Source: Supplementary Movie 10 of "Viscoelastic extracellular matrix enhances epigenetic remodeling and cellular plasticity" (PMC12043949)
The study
The authors culture primary ear fibroblasts from adult mice on RGD-coupled alginate gels whose stiffness and stress relaxation are set separately, and test whether substrate viscoelasticity affects the nucleus and chromatin.

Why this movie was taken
It is a fluorescence recovery after photobleaching (FRAP) test of heterochromatic regions. Live nuclei are labelled with the DNA dye Hoechst 33342 (grey); the paper treats intensely stained regions as heterochromatin and lightly stained regions as euchromatin. Three panels, one nucleus each, all on 2 kPa gels after 24 h: elastic (left), slow relaxing (middle, stress relaxation half time about 1000 s), fast relaxing (right, about 200 s). The yellow circle presumably marks the bleached spot (nominally 1 µm across). Confocal imaging: 7 pre-bleach images 0.74 s apart, a bleach pulse, then one image per second. The printed clock (min:s) reads 00:00 pre-bleach at the start and 01:59 post-bleach at the end; it may restart at the bleach. Scale bar 5 µm.

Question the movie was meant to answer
Does Hoechst fluorescence in the bleached heterochromatic spot change over time after bleaching, how quickly, and does this differ between the three substrates?

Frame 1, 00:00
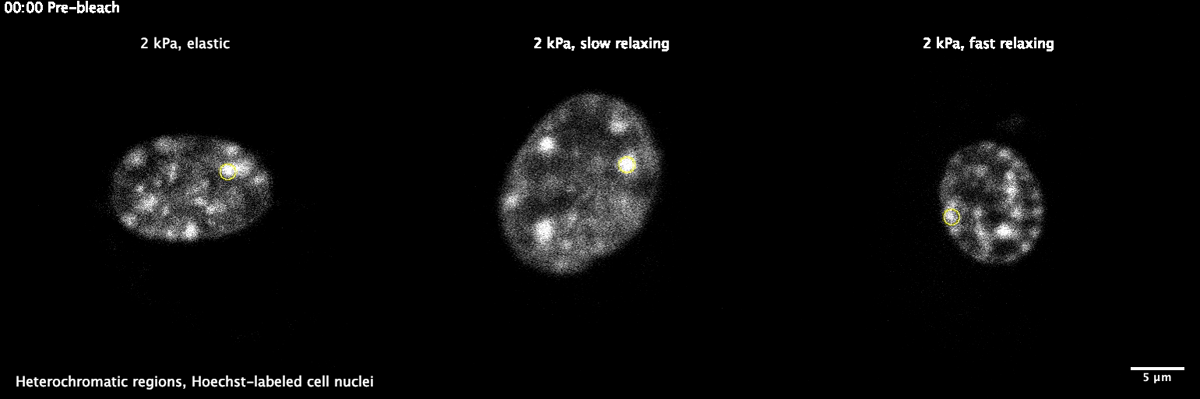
These are living mouse fibroblast nuclei, each holding its genome as dense heterochromatin set in looser euchromatin. In mouse cells, AT-rich satellite repeats around the centromeres cluster into chromocenters, which Hoechst marks strongly because it binds the minor groove of AT-rich DNA. The cells grip RGD on the gel through integrins, and in other systems, actin and LINC complexes carry such forces to the lamina and chromatin, so gel relaxation could plausibly alter packing.

Bleaching will destroy fluorescence in one dense spot. Hoechst binds reversibly, so any recovery could come from intact dye diffusing in and replacing bleached dye, or from labelled chromatin moving in. It would therefore report DNA mobility only indirectly, along with dye exchange and access to DNA.

All three nuclei are still unbleached, with bright foci against dimmer chromatin; the darker gaps are probably nucleoli, where DNA is sparse. The elastic-gel nucleus is elongated with many foci, and its target adjoins another dense domain. The slow-relaxing nucleus is the largest, with a few prominent foci, one of them the target. The fast-relaxing nucleus is smallest, with many closely spaced foci; its target abuts the nuclear edge, where chromatin could be lamina-tethered and slight nuclear drift would affect the reading. One nucleus per gel cannot attribute these differences to substrate.

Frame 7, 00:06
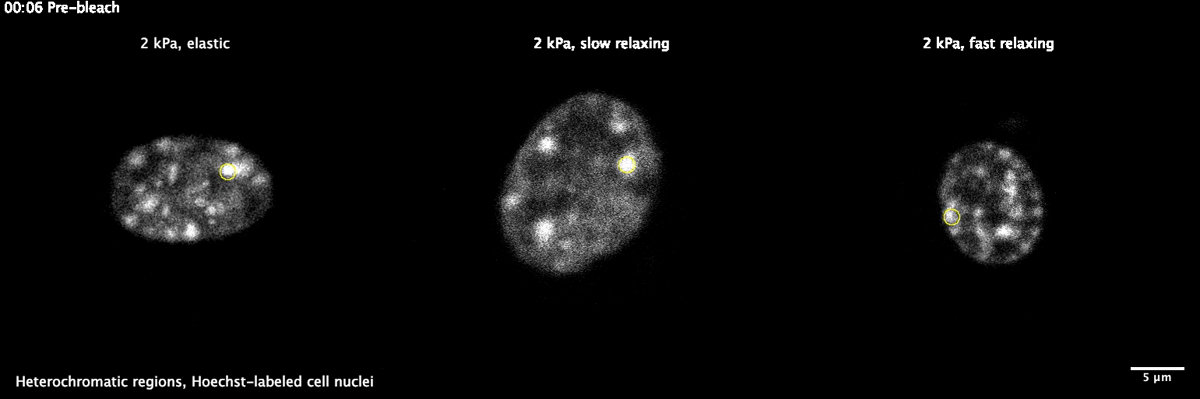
None of the three nuclei visibly changes before the bleach. The chromocenters keep their positions, shapes and relative brightness, and each nuclear outline stays put, so the dense domains are not moving, merging or dispersing at this resolution over these few seconds (about 4.4 s if the stated 0.74 s interval is right, rather than the printed 6 s). In other work, chromatin loci jiggle locally by roughly a tenth of a micrometre on this timescale, which would be too little to see here.

Steady brightness does not mean the dye is immobile: Hoechst could be leaving and rebinding DNA at equal rates, an exchange that only bleaching would expose. Imaging alone causes no obvious fading, so a sudden loss in the target can be credited to the bleach pulse. The fast-relaxing nucleus also holds still against its edge target, easing the drift concern for now, though not for the longer recovery period.

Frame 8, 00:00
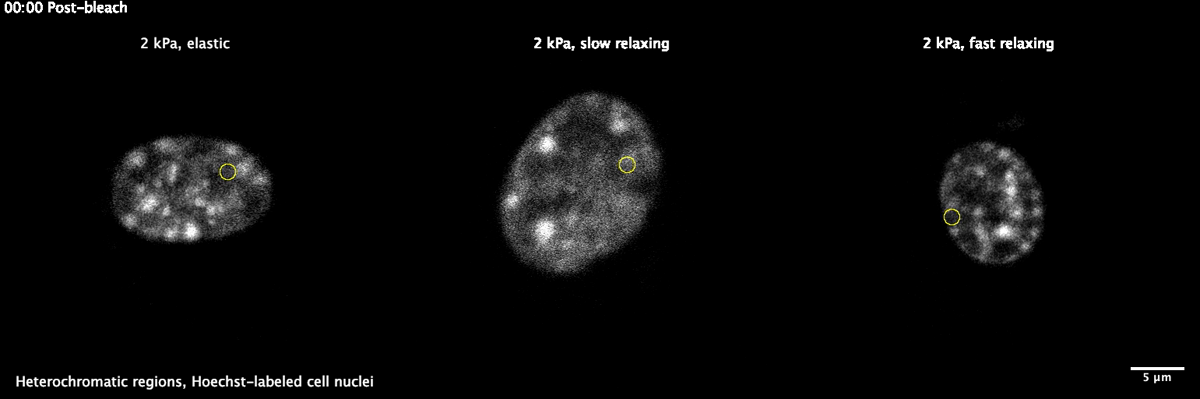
The bleach pulse has destroyed most of the Hoechst fluorescence in the targeted heterochromatin of all three nuclei. Relative to the rest of its nucleus, the target keeps about 25% of its signal on the fast-relaxing gel, and no more than about 30% on the elastic and 40% on the slow-relaxing gel, where the pre-bleach targets saturate the display. The DNA itself should still be there, compacted but dark, because bleaching inactivates the dye without unpacking chromatin. The clock has restarted at the bleach, so this is the zero point for recovery.

The loss is centred on the target but not confined to it: in the elastic-gel nucleus the adjoining dense domain survives yet loses roughly a quarter of its peak signal, while chromatin more than about 3 µm from the target loses only about 3 to 7% in the three nuclei. Bleached and intact dye therefore did not mix widely during the pulse, as expected if most Hoechst is DNA-bound. Nuclear outlines also hold, so drift cannot explain the loss.

In the slow-relaxing nucleus, the target falls to a little above the surrounding euchromatin rather than to black. That residue could be unbleached dye, out-of-focus chromatin or very early exchange, so recovery must be judged from each nucleus's own post-bleach level. No substrate difference in mobility can be read yet.

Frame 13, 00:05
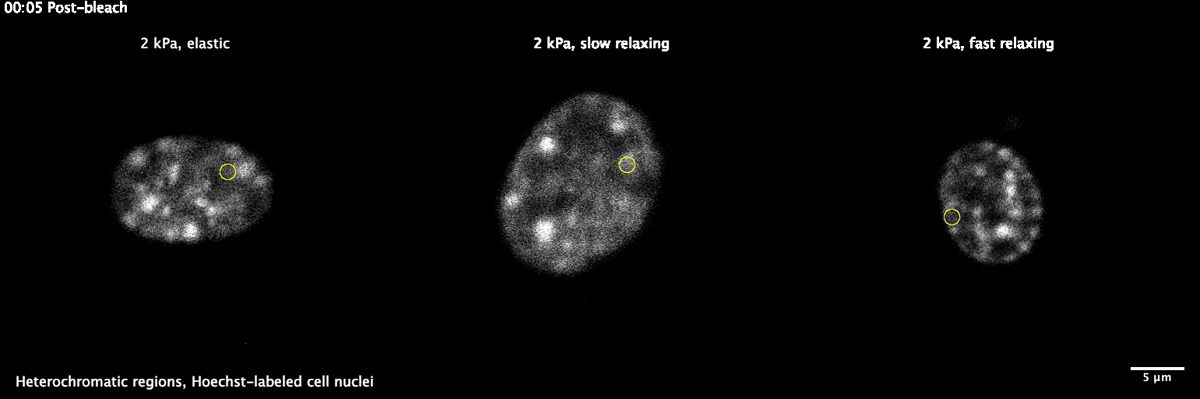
The bleached heterochromatin begins to regain Hoechst signal within the first five seconds on all three gels. Each target has won back about a tenth of its loss by 3 to 5 s, whereas unbleached chromatin elsewhere in the same nuclei stays level on average. The gain is small enough to be hidden by noise in single frames, and the targets remain much dimmer than the intact chromocenters.

A free molecule as small as Hoechst would be expected to cross a 1 µm spot in well under a second, so free diffusion alone does not set this pace. Intact dye probably enters from neighbouring DNA, slowed by repeated binding and release, while bleached dye leaves. Some bleached molecules returning spontaneously from a reversible dark state could also contribute to this earliest rise. The chromatin is not visibly flowing in: the dense domain beside the elastic-gel target does not spread into it, and the chromocenters and nuclear outlines hold their places.

Dye exchange therefore seems to start at once while large-scale chromatin movement looks limited. The early gain is similar in the three nuclei, so no substrate difference is evident yet.

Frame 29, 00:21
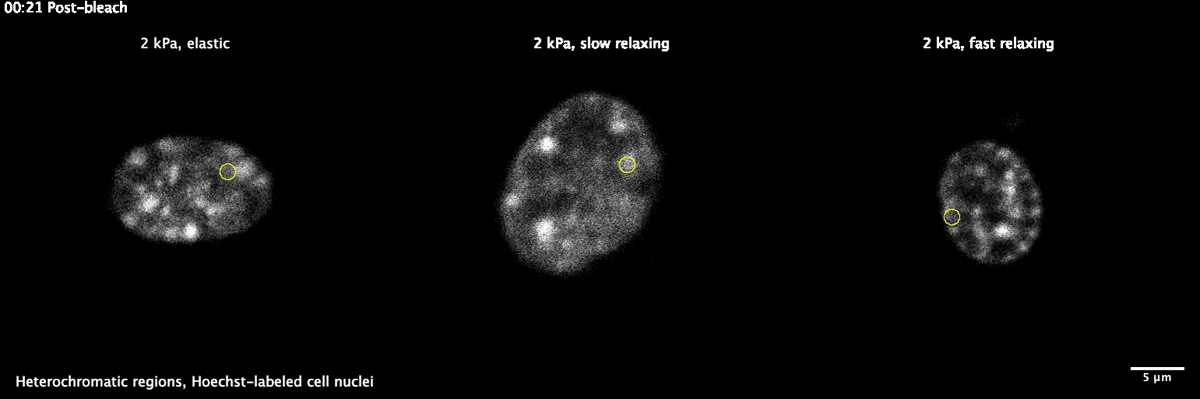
All three nuclei keep regaining Hoechst signal in their bleached heterochromatin, and this is the fastest stretch of recovery so far seen clearly. By about 20 s the slow-relaxing and fast-relaxing targets have each won back roughly a third of what they lost and the elastic-gel target about a quarter. The slow-relaxing target is the easiest to see because it started from a higher residual signal and now stands out from the euchromatin around it; the fast-relaxing target has gained a similar share at the nuclear edge.

A gain over tens of seconds fits bleached dye leaving AT-rich sites while intact dye arrives from elsewhere in the nucleus, each molecule binding and releasing repeatedly on the way. Chromatin flow is a weaker explanation: neighbouring chromocenters keep their shapes and spacing, and the dense domain beside the elastic-gel target does not spread into it. Drift is not the cause either, since the chromocenters of all three nuclei stay within about 0.1 µm of their earlier positions and unbleached chromatin does not brighten with the targets.

One nucleus per gel, unequal residual signal and different local DNA content mean that the lag of the elastic-gel target is not yet evidence of a substrate effect.

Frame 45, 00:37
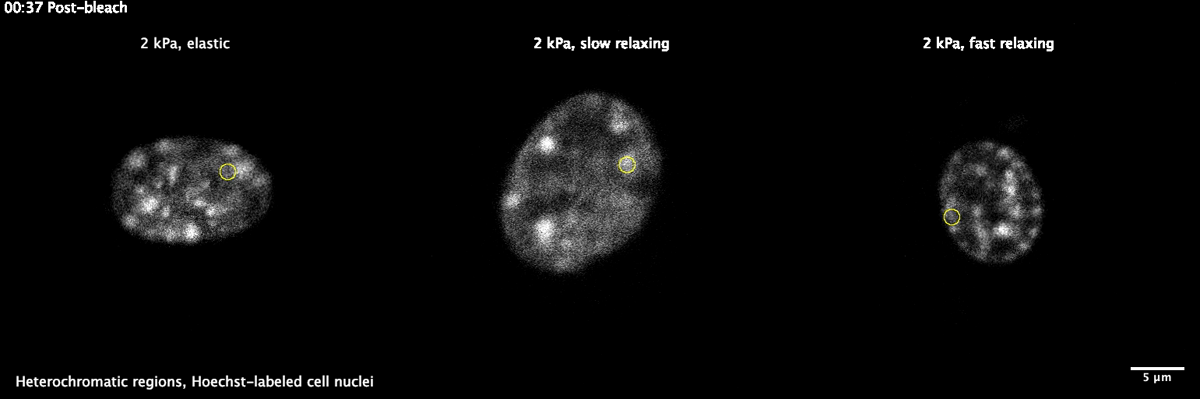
The slow-relaxing and fast-relaxing nuclei continue to regain Hoechst signal in their bleached chromocenters, but more slowly than before: each has now recovered a little over two fifths of its loss. The elastic-gel target gains only slightly, to a little under 30%, so its recovery is slowing earliest. The slow-relaxing chromocenter stands out most clearly, reappearing as a compact body in its original place, while still below the intact chromocenters.

This decelerating course fits dye exchange, in which intact molecules replace bleached ones at AT-rich sites and the exchangeable share becomes gradually used up. If intact dye comes mainly from nearby DNA, the adjoining dense domain in the elastic-gel nucleus might be expected to feed its target, yet no bright front crosses the boundary. That argues against chromatin sliding in, although diffuse dye transfer from that domain would leave no front.

Chromocenters keep their arrangement, so large-scale chromatin mixing remains unlikely. The elastic-gel nucleus has begun to turn by about one degree, too little to move its target appreciably. With one nucleus per gel, the difference cannot be assigned to stress relaxation.

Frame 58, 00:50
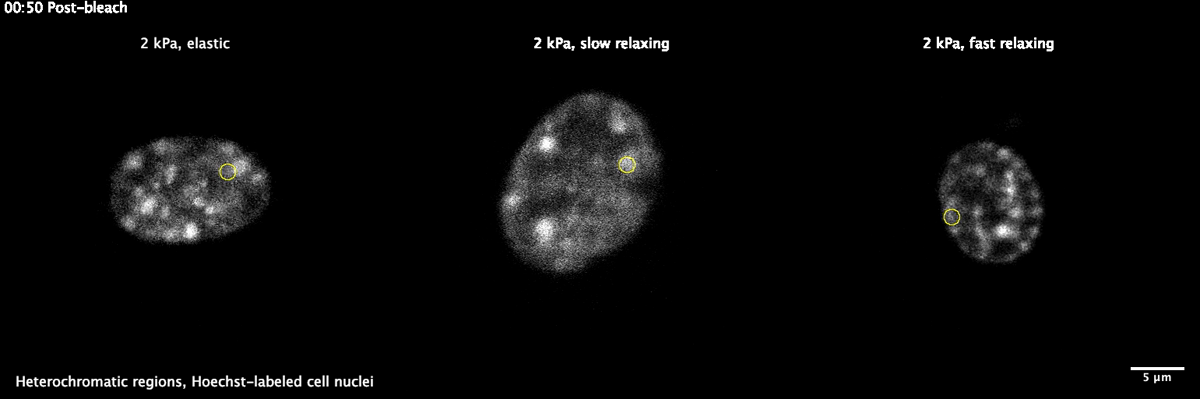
The elastic-gel nucleus shifts by about 0.2 µm and turns by roughly 2.5 degrees relative to its position at the bleach, so its target has become harder to read. Its chromocenters move together as one rigid pattern, carrying the intact dense domain toward the fixed circle, which makes this whole-nucleus rotation and drift rather than chromatin flowing into the bleached region. Cytoskeletal forces or small cell movements could turn the nucleus; stage drift alone would shift it without rotating it.

Brightening on the neighbour's side of the elastic-gel circle is therefore not evidence of Hoechst exchange: the far side of the circle does not gain over this interval. The other two targets, which are little affected by motion here, still rise. The slow-relaxing and fast-relaxing targets have each recovered about half of their loss, up from a little over two fifths at 37 s, although the fast-relaxing one still looks faint because its nucleus is fading and it started lower.

Exchange is thus slow and incomplete at 50 s. The elastic-gel target lags at about a third, but its movement and the single nucleus per gel leave no substrate effect readable.

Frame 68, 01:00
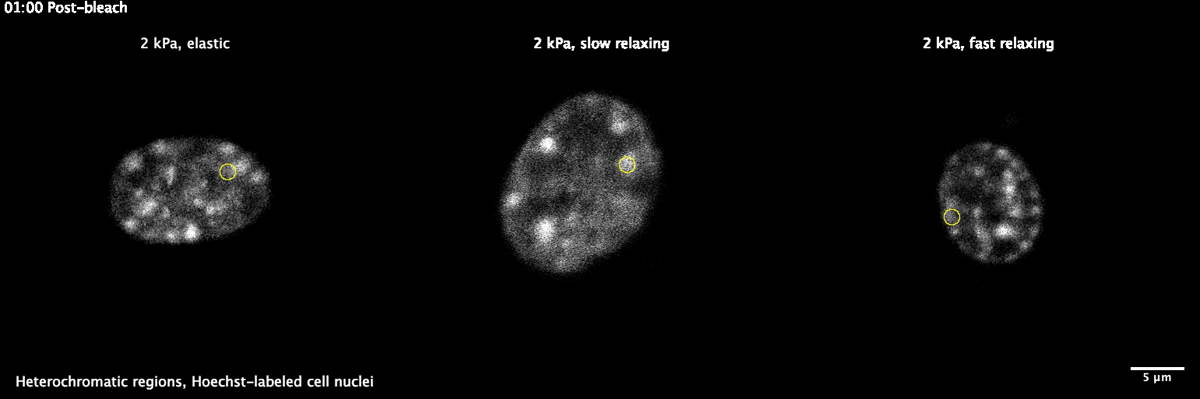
The bleached heterochromatin gains only a little more Hoechst signal in these ten seconds. The slow-relaxing and fast-relaxing targets edge past half of their loss, a step close to the noise over so short a time, while the elastic-gel target stays near a third. In the slow-relaxing nucleus, centre and rim of the target, and its opposite sides, have brightened by similar amounts. That fits dye exchanging at sites throughout the chromocenter better than neighbouring chromatin sliding in from one side.

The elastic-gel nucleus keeps turning, by about one more degree to roughly 3.6 degrees since the bleach, and some interior foci dim slightly as it does so. Its chromocenters still move as a rigid pattern, so the chromatin is being carried with the nucleus and not rearranged.

One minute of incomplete, slowing return suggests that effective exchange in dense AT-rich DNA takes tens of seconds, probably because dye repeatedly rebinds. A slower second component and a long-lived bound fraction both remain possible. No substrate effect is readable.

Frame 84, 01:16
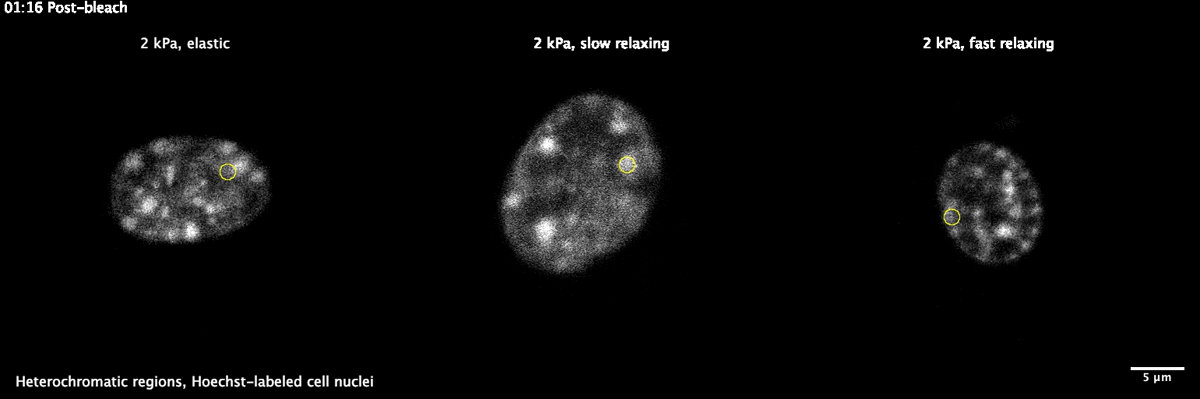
The fast-relaxing nucleus continues to refill its bleached heterochromatin: over these 16 s its target rises from a little over half to nearly 60% of the loss recovered. The slow-relaxing target creeps up to a similar share, whereas the elastic-gel target stays at about a third. Recovery is therefore gradual in two nuclei and nearly flat in the third. A second, slower phase of exchange at AT-rich sites could produce the continued rise, and long-lived binding of bleached dye could produce the flat course.

The fast-relaxing nucleus has also turned by two to three degrees since the bleach. Its interior chromocenters keep their spacing, and its target still rises when followed with the nucleus, so the turn does not create the recovery.

The elastic-gel nucleus has stopped turning, and some small interior foci regain definition from about 68 s while the spacing of its chromocenters holds. Because these foci reappear in place, a small change in nuclear height or tilt explains them better than new chromatin compaction. Its intact dense neighbour keeps a distinct border with the target, so chromatin is still not visibly refilling the spot, and no substrate effect is readable.

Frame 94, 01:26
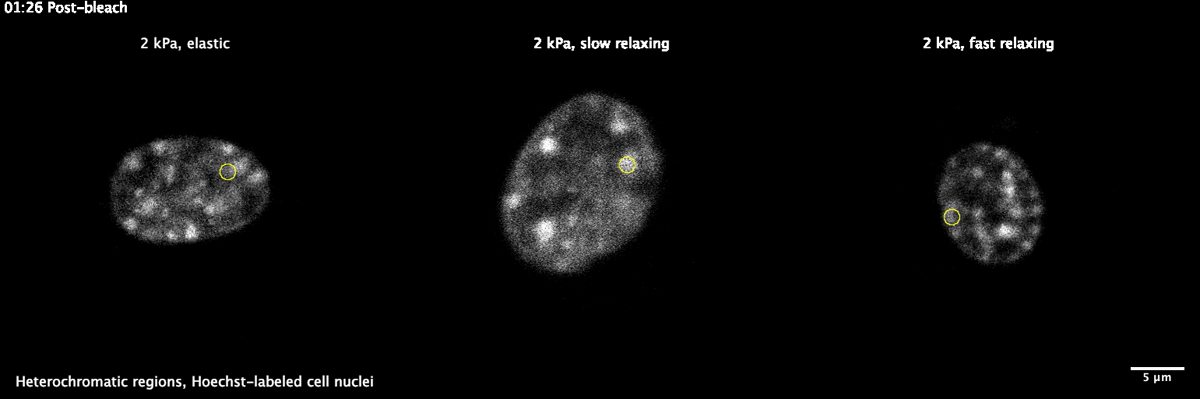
The slow-relaxing and fast-relaxing nuclei still gain a little Hoechst signal in their bleached heterochromatin, each reaching nearly 60% of its loss recovered. The elastic-gel target stays at about a third once the dimming of its whole nucleus is allowed for. Exchange is thus slow but not finished in two of the three nuclei.

The elastic-gel nucleus changes most: its mean signal falls by roughly 5% and several chromocenters, including the target's dense neighbour and interior foci, become dimmer and less crisp while keeping their positions. At the same time a few foci near the nuclear edge become brighter. Opposite changes within one nucleus point to a slight change in height or tilt, because imaging-induced fading or general decompaction should not brighten any of them. Distant foci dim too, so the neighbour is probably not losing dye or chromatin into the target.

A flat target in a dimming nucleus can mask a small relative gain, so recovery there needs correction against unbleached chromatin before the gels are compared. The fast-relaxing nucleus has turned further, to about four degrees since the bleach, again with its chromocenters keeping their arrangement.

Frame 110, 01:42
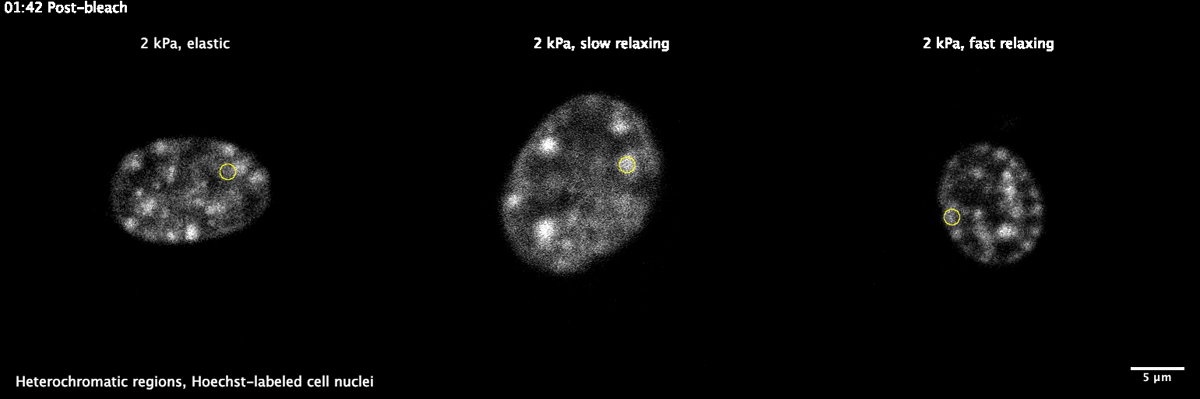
The fast-relaxing nucleus keeps refilling its bleached heterochromatin, which rises over these 16 s to about 65% of the loss recovered. The slow-relaxing target is now nearly level at about 60%, and the elastic-gel target stays level at about a third. The slow-relaxing chromocenter fills fairly evenly and is close to the dimmest of its nucleus's prominent intact chromocenters, though still below the brightest. Its true completeness is somewhat lower than it appears, because its pre-bleach signal saturated the display.

The fast-relaxing target also gains on the side facing the nuclear edge, where it was brightest before the bleach. Signal returning to where the DNA had been dense fits dye rebinding to chromatin that stayed in place within the nucleus, though slight rotation blurs this comparison.

The elastic-gel nucleus stops dimming, and several of its foci look as crisp as before or slightly crisper. Its chromocenters keep their relative positions as it starts to turn back slightly. In all three nuclei chromocenter spacing holds, so dye exchange within largely stationary chromatin still fits better than chromatin flow. The lag of the elastic-gel target cannot be assigned to the gel from one nucleus.

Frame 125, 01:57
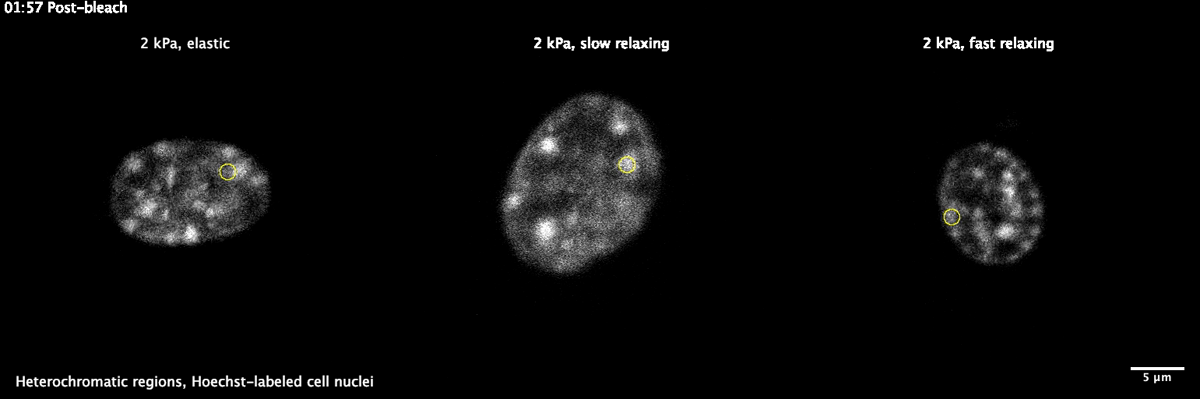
The bleached heterochromatin has nearly stopped gaining Hoechst signal in all three nuclei. The targets level off with about 60% of the loss recovered on the slow-relaxing gel, 64% on the fast-relaxing gel and 35% on the elastic gel. Most of the dye that exchanges within two minutes seems to have done so, leaving a share that is bound for longer or whose source of intact dye has been depleted.

The elastic-gel nucleus moves again, sliding by roughly 0.15 µm and holding part of its earlier turn. Its main chromocenters travel together, and interior foci that had dimmed become brighter as mean nuclear signal rises slightly. A few foci also subtly change shape and contrast. Change in height or tilt during this movement is the likeliest cause, though small local chromatin motion could contribute. Its dense neighbour still borders the target without filling it, so large-scale chromatin flow finds no support.

The elastic-gel target shows the least return, but it also sits in the nucleus that moves and changes focus most, and saturation before the bleach blurs the exact fractions on the elastic and slow-relaxing gels. Normalised curves from many nuclei are needed to test a substrate effect.

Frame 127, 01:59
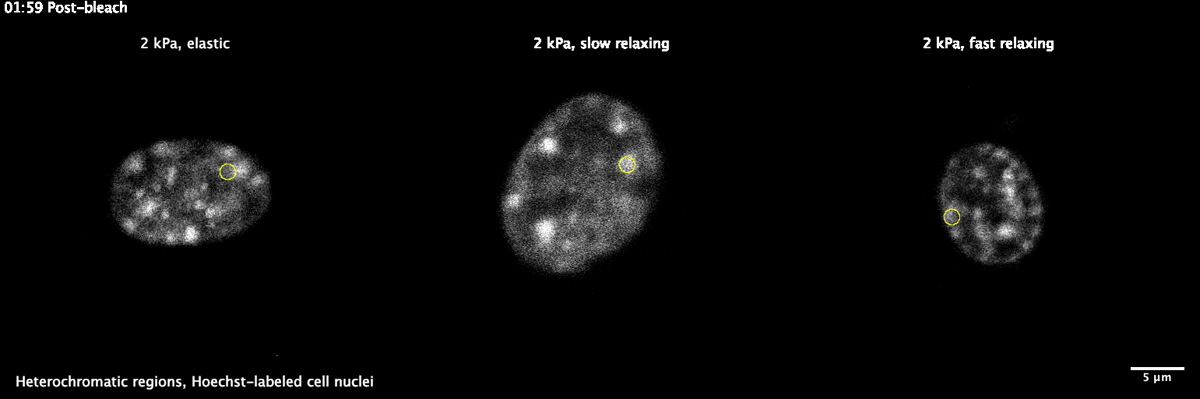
The bleached heterochromatin does not change measurably in these last two seconds; small differences between frames are flicker. All three targets end well above their post-bleach level. The slow-relaxing one is a distinct, diffuse chromocenter again, the fast-relaxing one is visible at the nuclear edge, and the elastic-gel one is only moderately brighter than at the bleach. In the elastic-gel nucleus, the central-right foci look more distinct again without having moved relative to the others, so noise or slight focus change explains their contrast.

Over two minutes, the chromocenters of each nucleus keep their spacing even though two of the nuclei turned by a few degrees, while the bleached sites recover about a third to two thirds of their lost signal. Exchange of reversibly bound dye within a nearly fixed chromatin pattern probably explains this, so the movie supports limited large-scale DNA mixing but measures chromatin mobility only indirectly. Whether stress relaxation alters recovery remains untested with one nucleus per gel.

